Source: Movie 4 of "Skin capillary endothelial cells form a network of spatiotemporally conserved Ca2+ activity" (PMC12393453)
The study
The authors use two-photon microscopy to film calcium in endothelial cells of the capillary plexus in hairless paw skin of living, anaesthetised adult mice, and test what the gap junction protein Connexin 43 (Cx43) does in it.

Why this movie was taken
It compares a control mouse (left) with a mouse whose endothelial cells have had Cx43 deleted by tamoxifen-induced Cre (Cx43cKO, right). Endothelial cells express the calcium sensor GCaMP6s (green, brighter when calcium rises) and the nuclear marker H2B-mCherry (magenta). Frames are projections of stacks about 12 µm deep, 3.44 s apart, 300 frames (17 min 12 s), with a printed clock starting at 00:00. Scale bar 20 µm. After the timelapse comes a still maximum intensity projection of GCaMP6s over the whole recording, in a fire colour table (dark blue low, white high); it is not a time point.

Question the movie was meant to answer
Does calcium activity in capillary endothelial cells differ between control and Cx43cKO mice, and if so, how?

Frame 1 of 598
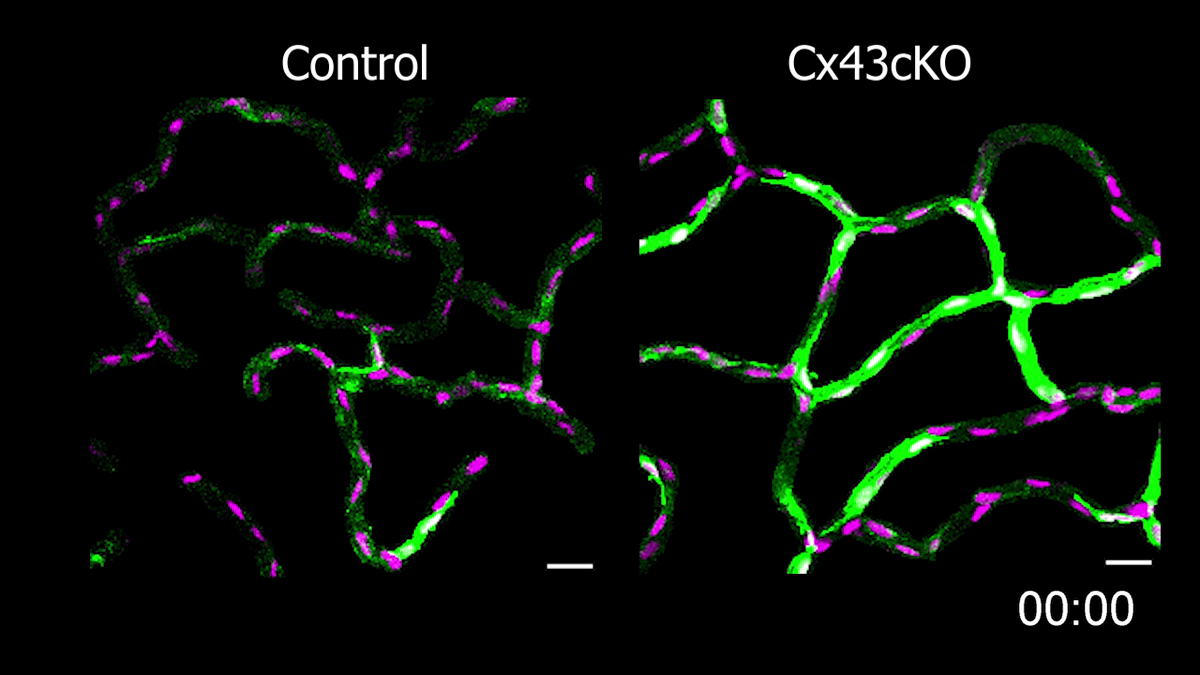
Capillary endothelial cells form the walls of this skin plexus, thin flattened cells joined end to end into branching tubes, with H2B-mCherry marking their nuclei, mostly stretched along the vessel axis. In endothelium generally, flow and chemical signals raise cytosolic calcium through IP3-triggered release from the ER and entry through membrane channels; pumps then clear it, usually within seconds to minutes. Calcium helps control nitric oxide production, junctions and vessel tone. Gap junctions, including those built from Cx43, can pass ions and small messengers such as IP3 between neighbours, so deleting Cx43 tests whether this coupling shapes when, where and for how long cells signal.

At the start, most control cells rest near baseline, their GCaMP6s barely outlining the tubes, while a few are active, notably in a short connecting segment at a branch point and in one stretch of a lower vessel. In the Cx43cKO plexus, calcium is high in many cells along several adjoining segments and junctions, yet cells in the upper-right loop and parts of the lower vessels stay low, so the elevation is not uniform. One time point cannot separate sustained calcium from overlapping brief transients, and different sensor expression between the mice could contribute to the contrast.

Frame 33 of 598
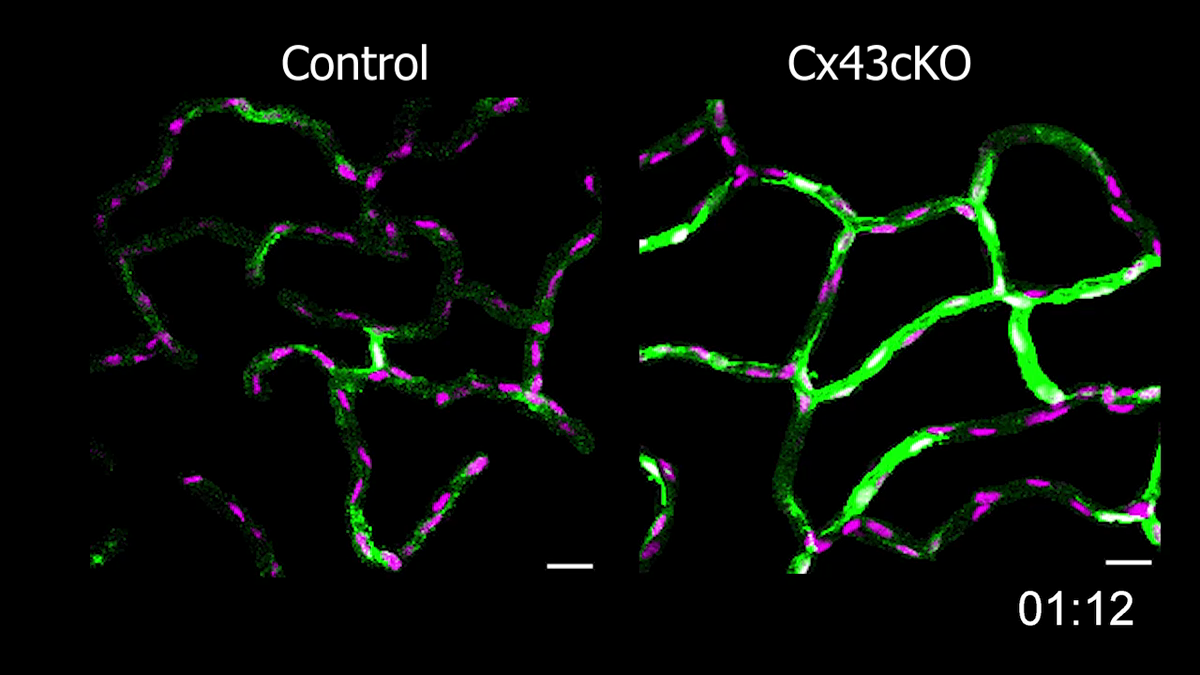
Control endothelial cells are firing separate, short calcium transients, whereas many Cx43cKO cells hold calcium high. In the control's lower vessel, a cell across the bend jumps within about 7 s near 00:30 while the stretch bright at the start is still mostly high. That stretch clears by about 00:51; the second cell is near baseline by 01:01 and partly up again at 01:12. The short connecting segment dims around 00:24, then flares from 01:05, so the same cells can signal repeatedly. Release and clearance are evidently both working there. The overlap at the bend could be a signal passed between neighbours or independent firing.

In the Cx43cKO plexus, largely the same segments stay bright for over a minute, which argues against chance overlap of brief transients. Other mutant cells still fire and recover: a cell at the upper-right junction dims by 00:34 and peaks again at 00:55 and 01:08, the left horizontal vessel rises and subsides, and a lower-left stretch loses about a third of its signal by 01:08. Probably, in the persistent cells, influx or release continues or clearance lags, but saturated display could hide oscillations, and higher sensor expression remains possible.

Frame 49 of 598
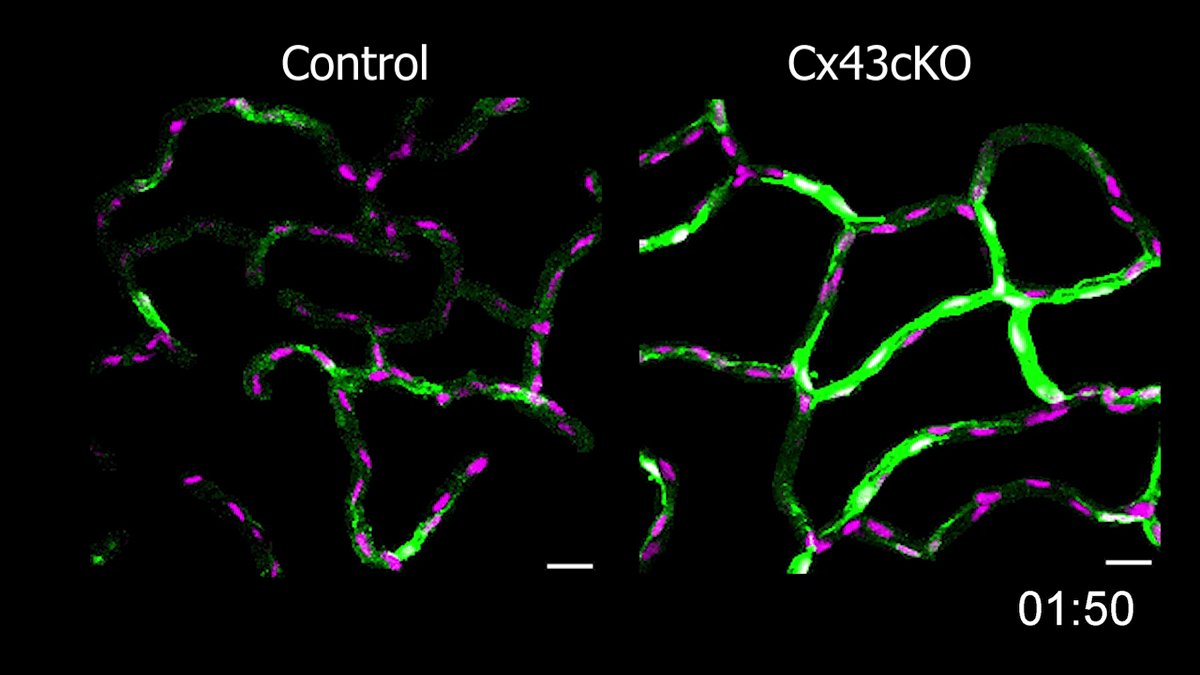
Control endothelial cells keep firing at scattered sites and then clearing their calcium. A cell in the upper-left vessel goes from near baseline at 01:32 to a strong flare by 01:36, peaks near 01:39 and is still about half up at 01:50, when a cell lower on that side is peaking. Cells between them stay dim, and a cell at the lower-left junction had already fired at 01:29–01:32, which argues against a simple travelling wave; local triggers seem likelier. Fast release followed by slower pumping would fit that flare. Other control events last longer: the left limb of the lower bend is up from 01:12 to about 01:32, the short connecting segment stays high until about 01:36 before dropping to near baseline by 01:50, and one top-vessel stretch remains moderately elevated throughout.

In the Cx43cKO plexus, the central connected segments remain high, extending the plateau to nearly two minutes. Calcium still changes elsewhere: an upper vessel stretch beside a junction brightens from about 01:30, while the left horizontal vessel dims and the upper-right junction cell, bright until about 01:30, falls to a low level by 01:50. Some mutant cells can therefore lower calcium within seconds, so clearance is probably not lost altogether; prolonged influx or release in the persistent cells is one possibility.

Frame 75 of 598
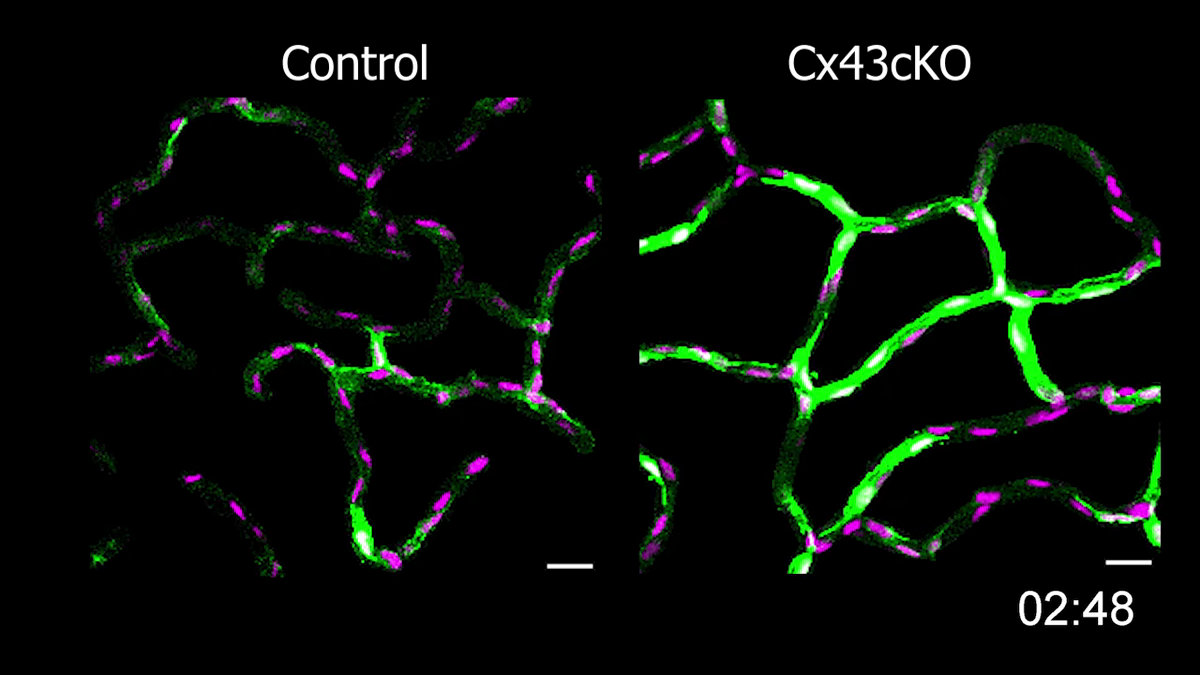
Control endothelial cells keep trading brief calcium transients. The cell in the short connecting segment, near baseline at 01:50, flares by 02:10, is down again by 02:17 and flares once more at 02:48, so it releases and clears calcium within seconds and is ready to fire again in under 40 s. Others take turns: the adjoining horizontal vessel peaks at 01:56, cells around the right-hand junction rise near 02:38, and the left limb of the lower bend lights up at 02:48. The sites do not follow one steady path, again favouring local triggers, though coupling could still shape each event.

In the Cx43cKO plexus, the central plateau now approaches three minutes, but its neighbours are not static. The upper-right junction cell jumps from low to strongly active between 01:50 and 01:56 and stays mostly high to 02:48, and the left horizontal vessel flares near 02:03. Cells just below the upper-left junction are high by 02:17, the stretch between the upper junctions follows by 02:24, and the right part of a lower vessel dims. Mutant cells can therefore switch on as abruptly as control cells. Recruitment beside bright cells might reflect signalling that needs no Cx43, through other connexins or released messengers, or a shared local stimulus.

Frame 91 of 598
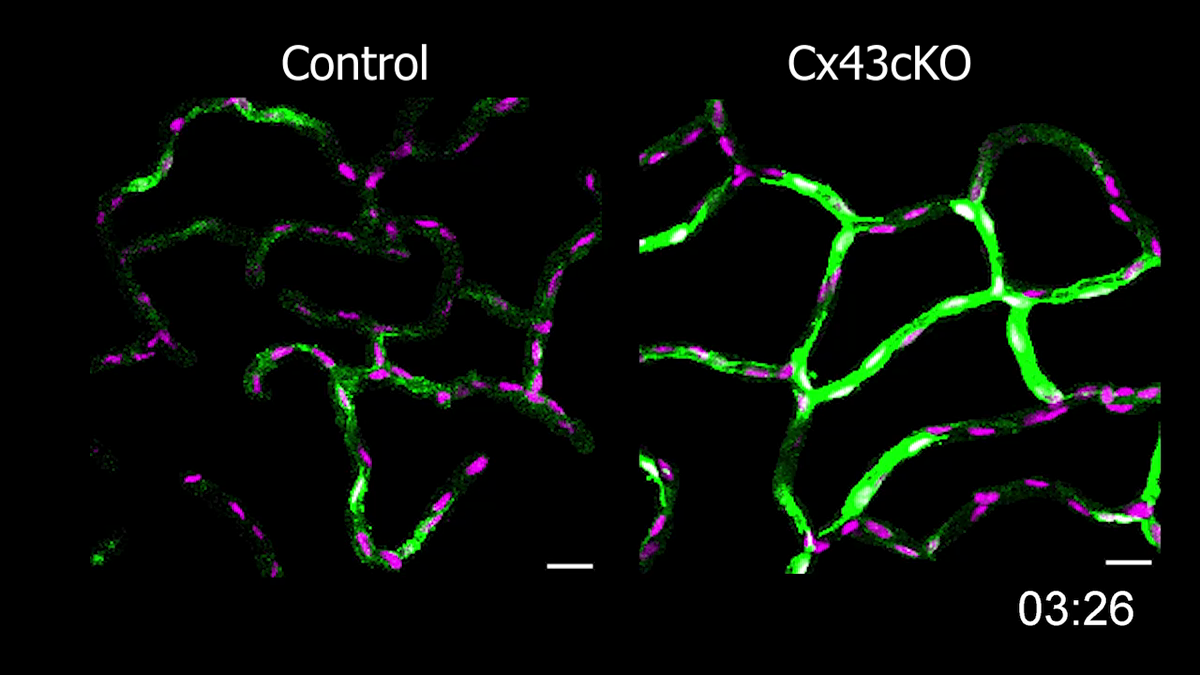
Control endothelial cells keep passing through separate calcium rises and recoveries. In the lower vessel, the cell in the bend's left limb falls from its 02:48 peak as a cell in the right limb flares by 02:58. That cell clears by 03:12 and is rising again by 03:22, while a stretch farther up the left limb rises from 03:12 to 03:26. Left then right repeats nothing of the earlier order, when the left limb followed the right, so local communication is possible at the bend but two overlaps could be chance. Elsewhere, the right-hand junction peaks around 03:09–03:12 and subsides by 03:26, when the upper-left vessel flares strongly from near baseline and top-vessel cells brighten. The short connecting segment decays more slowly, over about half a minute, so clearance or residual release differs between events.

In the Cx43cKO plexus, the same central cells stay high, now for almost three and a half minutes. The upper-right junction cell clears by 02:58, stays low to 03:12 and is strongly active again by 03:19, while the lower-right vessel dims. Mutant cells beside the plateau thus still recover and refire, whereas the plateau itself is probably maintained by continuing influx or release.

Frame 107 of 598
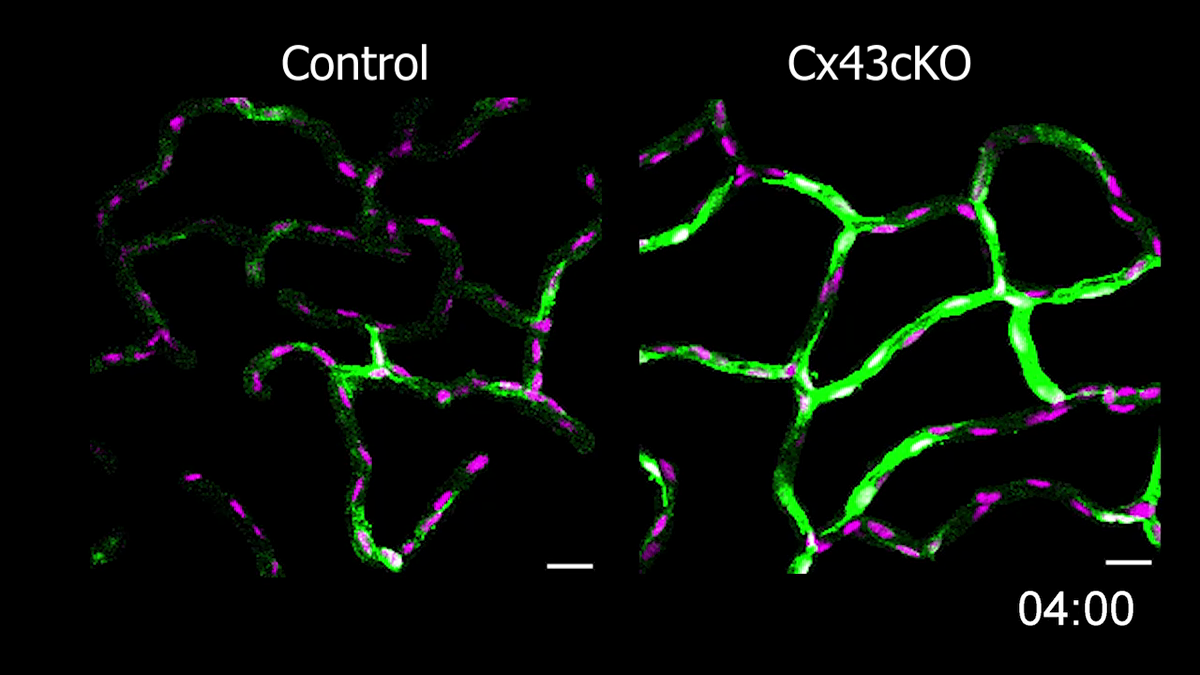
Control endothelial cells keep firing and recovering, and two sites now suggest coupling between neighbours. The short connecting segment starts to climb from about 03:36, steepens at 03:47 and stays high to 04:00. A strip running left from its base brightens at 03:50, and the cell at its base at 03:57–04:00. That lag fits IP3 or calcium passing through gap junctions, though a shared trigger would look similar and the strip may belong to the segment cell itself. At the lower bend, the left-limb cell clears by 03:36, cells at the apex flare at 03:43, partly recover, and flare again at 04:00, about 17 s later. The curved upper vessel peaks separately near 03:36, so local triggers still operate.

In the Cx43cKO plexus, the central plateau reaches four minutes. The upper-right junction cell that was bright at 03:26 has dropped sharply by 03:40 and stays low to 04:00, while the quiet upper-right loop rises modestly. Brief events and recovery therefore persist without Cx43, making a general failure of clearance less likely; persistent cells probably have sustained influx or release.

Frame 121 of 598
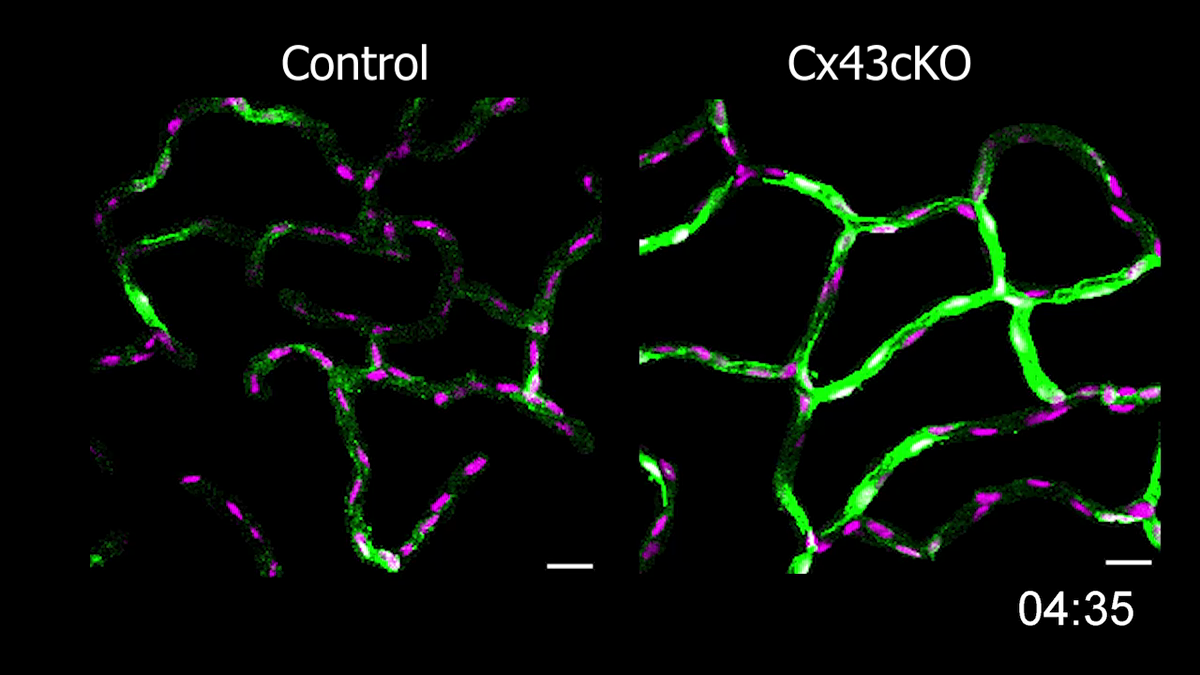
Control endothelial cells keep firing and recovering, now with a possible relay down the left side. The upper-left cell flares by 04:11, the next bend brightens faintly at 04:21, the adjoining branch lights up by 04:24, and the cell below jumps from near baseline to a strong flare by 04:31–04:35. Steps of several seconds or more are slow for a calcium wave. Slow transfer of IP3 through gap junctions is one idea, but in intact arteries IP3-evoked waves spread without relying on that route (PMC12243451), and the weak signal between sites leaves independent triggers possible. At the lower bend, cells at the apex stay high from about 04:00 to 04:35, so a control cell can hold calcium for more than half a minute. The short connecting segment is high until 04:18 and near baseline by 04:28; its neighbour had faded earlier, so each cell seems to set its own duration.

In the Cx43cKO plexus, the central plateau passes four and a half minutes. The upper-right junction cell fires again from 04:07 to about 04:24 and clears, the upper-right loop sinks back and the stretch between the upper junctions rises modestly, so calcium is still regulated around the persistent cells.

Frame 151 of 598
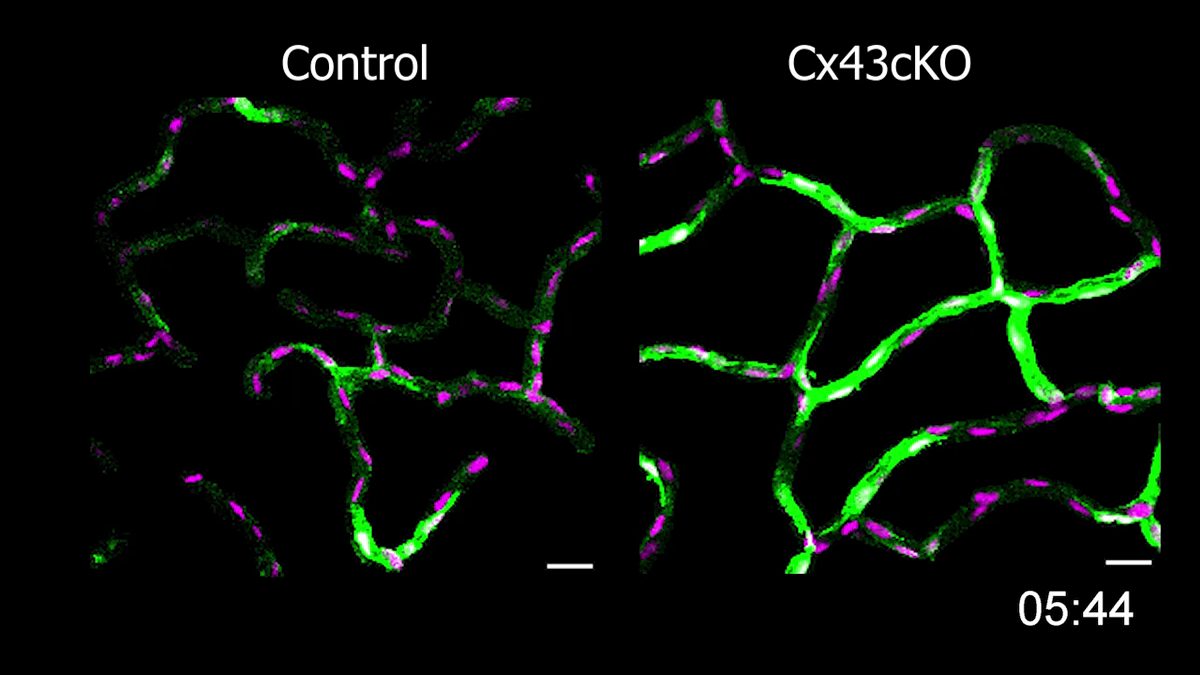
Control endothelial cells keep recovering and refiring, and neighbours are active in sequence at two sites. The strong left-side flare of 04:35 has largely cleared by 04:45, just as the adjoining branch above it reaches its own peak, which lasts to 04:48. Activity there thus peaks in the order opposite to its start, which weakens a one-way relay. Both rise again together near 05:19–05:23 and fade by 05:30. The upper-left vessel fires separately around 04:52–05:02. At the lower bend, the apex stays high to about 04:59 and calcium is low by 05:09; the right limb then brightens modestly at 05:30, and both limbs are strongly active by 05:44. The short connecting segment rises at 05:19–05:30, then dims as the junction to its left lights up from 05:33. This repeated lag could reflect local coupling, though a shared trigger or chance still fits.

In the Cx43cKO plexus, most central cells stay high, approaching six minutes. The upper-right junction cell pulses once near 04:48 and then stays low. The segment descending from that junction partly declines, while the left horizontal vessel and the base of the loop brighten, so even parts of the plateau can be lowered; probably influx or release varies cell by cell.

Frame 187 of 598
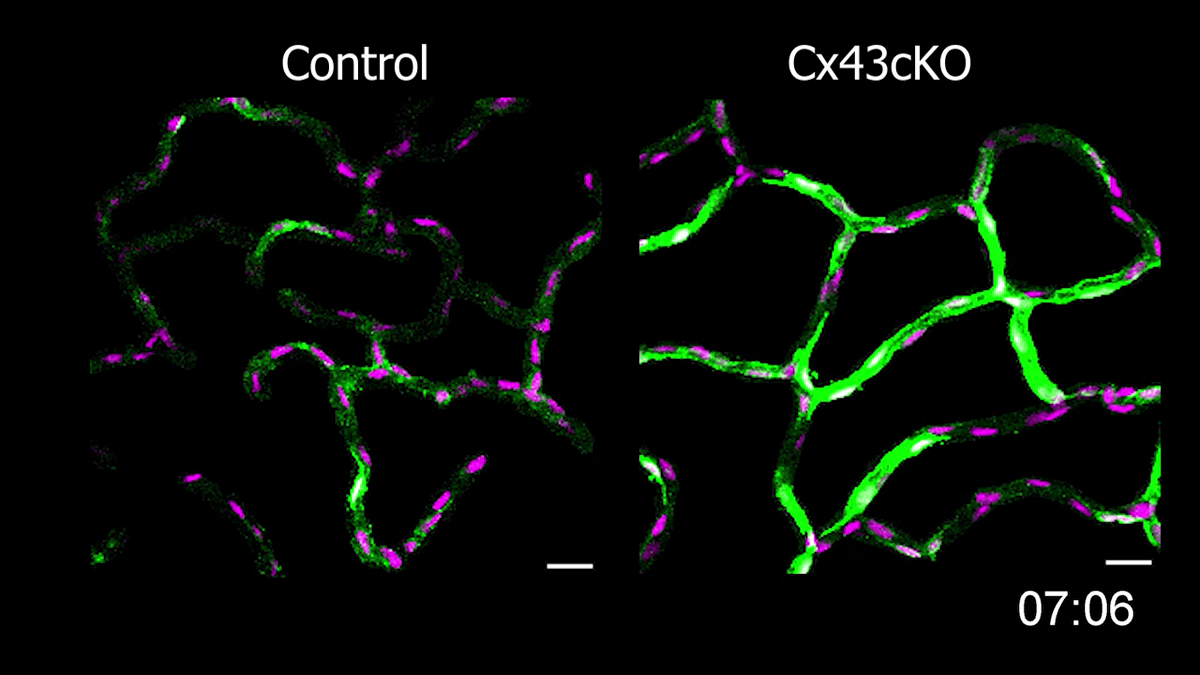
Control endothelial cells keep firing and clearing, and the order of firing between neighbours varies. The stretch to the right of the short connecting segment is high at 06:11–06:25; the segment starts to rise at 06:25, flares by 06:35–06:39 and is low by 06:52. On the left side, the upper-left vessel flares from 05:47 to 06:01, the lower cell is active at 05:57–06:11, and the branch between them peaks last, at 06:21–06:25. That weakens a fixed downward path but still allows loose coupling, or independent triggers. The lower cell fires again at 06:52 and is quiet by 07:06. At the lower bend, the left limb subsides by 05:57 and the right limb by about 06:08; at 07:06 a cell farther up the left limb flares, as the curved upper vessel independently builds to its own flare.

In the Cx43cKO plexus, the central plateau passes seven minutes. After nearly two minutes at a low level, the upper-right junction cell fires from about 06:32 to 07:00, and the segment descending from it regains its brightness at the same time, so mutant neighbours can still change together. The rightward branch and base of the loop dim. Persistent cells probably balance ongoing calcium entry or release against pumping, with that balance drifting slowly.

